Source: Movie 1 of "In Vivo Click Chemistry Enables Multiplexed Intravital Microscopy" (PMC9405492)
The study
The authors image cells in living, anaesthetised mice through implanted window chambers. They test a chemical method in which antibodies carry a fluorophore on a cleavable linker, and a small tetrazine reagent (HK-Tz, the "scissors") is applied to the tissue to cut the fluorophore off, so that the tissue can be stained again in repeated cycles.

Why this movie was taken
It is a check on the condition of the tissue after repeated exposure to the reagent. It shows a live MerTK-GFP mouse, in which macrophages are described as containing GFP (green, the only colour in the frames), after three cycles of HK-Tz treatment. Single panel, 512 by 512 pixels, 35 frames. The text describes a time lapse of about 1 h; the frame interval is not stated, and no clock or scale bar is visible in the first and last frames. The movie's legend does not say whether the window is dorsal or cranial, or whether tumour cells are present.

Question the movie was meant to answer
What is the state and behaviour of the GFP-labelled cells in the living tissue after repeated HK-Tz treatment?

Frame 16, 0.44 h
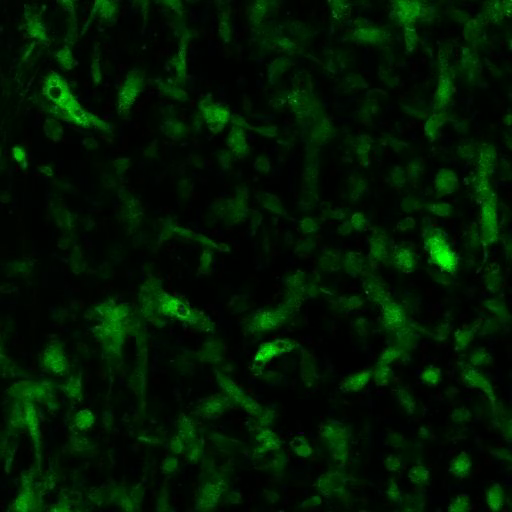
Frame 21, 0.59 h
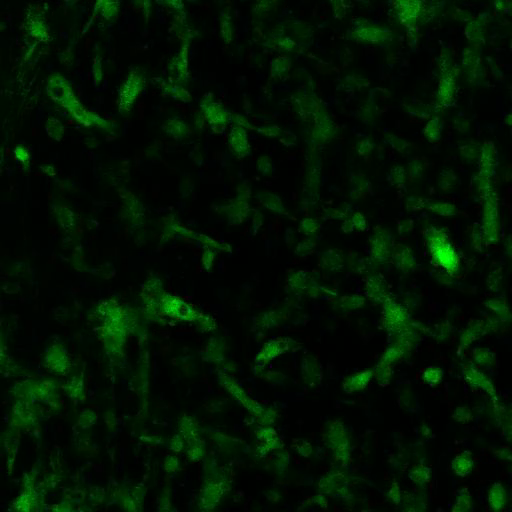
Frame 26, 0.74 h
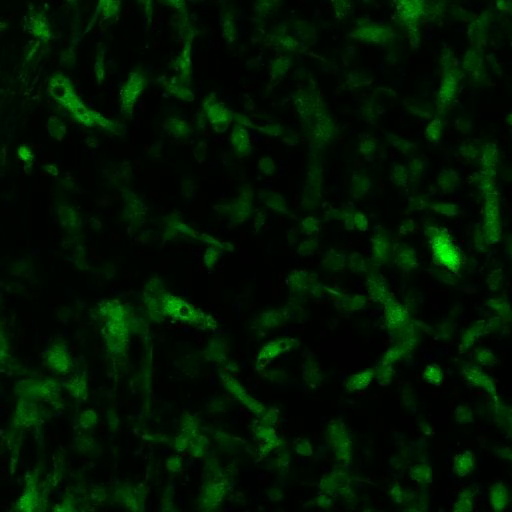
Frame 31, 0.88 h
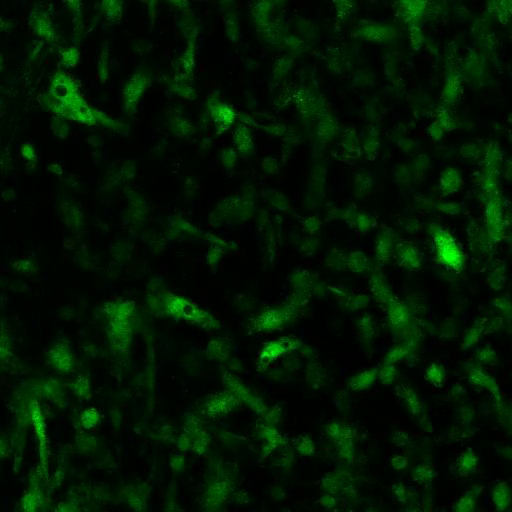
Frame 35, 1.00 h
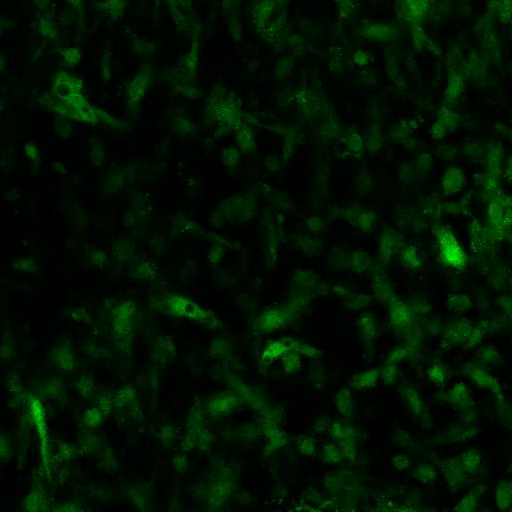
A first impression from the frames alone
Abrupt change from a compact bright core to a ragged, spread outline, followed by strong dimming. Seen: the cell is compact and bright at 0.91 h and at early times, but is broad, ragged and pale by 0.94-0.97 h and one of the dimmest large cells at 1.00 h. Inference: spreading or ruffling would first redistribute GFP, and later loss of total GFP would raise the alternative of injury or lysis. This is the only cell whose late course could be either activation or early damage, and the movie ends before the two can be separated. It matters directly for the tissue-health question.

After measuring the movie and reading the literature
One macrophage suddenly spreads without clear GFP loss
Near the end of the film one green macrophage (1 of 35 bright spots measured) abruptly changes from a bright compact body to a wider ragged one, while most of its green signal in the imaged plane is redistributed rather than lost and the whole picture dims.

What decides between activation and injury could not be tested: there is no death dye, membrane marker, z-stack or untreated time lapse. What can be tested is whether this macrophage really changed and whether it lost fluorescence. It changed; strong loss is not supported.

The recording drifts in depth, leaving its starting plane and later partly returning, so cells can fade without doing anything. I therefore compared the cell with its immediate surroundings. From frame 32 to 33 the surroundings are almost unchanged (correlation 0.987), while the cell's peak falls to 0.71 and its area grows 1.28-fold with total signal at 1.01. The surroundings match early frame 13 best in frames 33-35, when the cell was compact.

The movie supplies its own control. When the plane drifts in frames 13-19 the same cell loses up to 30% of its peak over three frames, but then its total falls as well and its area does not grow. I then applied one measure to every bright spot: peak down, total kept, area up. At frames 32-35 it is met by 1 of 35 spots, this cell. Over all one-frame steps it is met by 2 of 1,364, the other being fading specks on a strand.

Several results limit the claim. Two to four other spots enlarge more. The left-hand extensions existed at early depths, and the upper-right edge passes its early position only in frames 34-35. Peak drops of this size occur elsewhere.

The final dimming is shared by the field, which falls 4, 8 and 14% in successive frames. After correction the cell's total stays between 82.0 and 85.6 thousand units; the old core loses 38% and the surround gains 21%. Other gain estimates put the final total at 0.90-1.04, so a loss of about 10% is possible, and the total ranks fourth lowest of 35.

The likeliest reading is spreading or ruffling, or a GFP-dense body flattening; this mechanism is inferred. The cell's own vertical movement, an overlapping second cell, or injury with GFP retained remain open.

The paper says only that cells were healthy and moving. Fig. S6 appears to show the same field, with the cell compact after cycle 3. The other two movies cannot test the event. Macrophage reshaping in living skin is known. For tissue health, this cell gives no positive evidence of lysis, and nothing links its change to the reagent.

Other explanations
1) Focus or depth drift only, about 14%. For: drift is real, and in f13-19 the same cell loses up to 30% of peak over 3 frames. Against: then total also falls (0.86-0.87) and area is 0.94-1.00, unlike the event (total 1.01, area 1.28); surroundings match f13 better than f1; 1 of 35 spots shows the signature. The cell's own movement in z remains untested.

2) Lysis, or early injury with GFP leakage, about 8%. For: abrupt, ragged, core lost; f35 total possibly 10% down and 4th lowest of 35. Against: totals unchanged at f33-34, and signal stays in a structured rim. A death dye is needed; injury with GFP retained is not excluded.

3) Two overlapping cells, the bright one moving off or out of plane, about 6%. For: sharp bright core on a paler skirt. Against: departure should reduce the total.

4) Scan or codec artefact, under 2%. Odd-even offset 0 in the cell in f31-35, band shifts similar down the frame. Some jagged texture may be compression.

5) Bleaching: the f33-35 dimming is field-wide; whether bleaching, focus or display caused it was not determined. It cannot by itself redistribute signal inside one cell.

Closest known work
Nearest opened: PMC12675291 (passages read): intravital dermal macrophages; cites macrophage 'cloaking' as an acute behavioural response to laser tissue damage. Same: macrophages reshape in living skin. Differs: induced injury; here no lesion or trigger is identified. Left as new: only the individual instance, a MerTK-GFP cell redistributing its signal within one frame step.

PMC9405492 (source; opened): same movie, general motility claim only.

Not opened, abstracts only: PMC11507850 (ruffles review), PMC4961461 (dermal perivascular macrophages extend protrusions in steady state), PMC12402336 (macrophage pseudopods in bacterial infection).

Ten searches found no report of this exact event; that search was limited.

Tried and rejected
Pure focus explanation: tested by local depth matching and by the movie's own drift episode; disfavoured, not excluded. Cell-specific strong GFP loss: not supported after gain correction; a loss of about 10% remains possible. Line jitter: none found. Area growth as a unique feature: rejected. Peak drop as unique over the movie: rejected. Combined signature: 1 of 35 spots at f32-35, 2 of 1,364 spot-steps overall. A check's crop was mis-centred and not used.

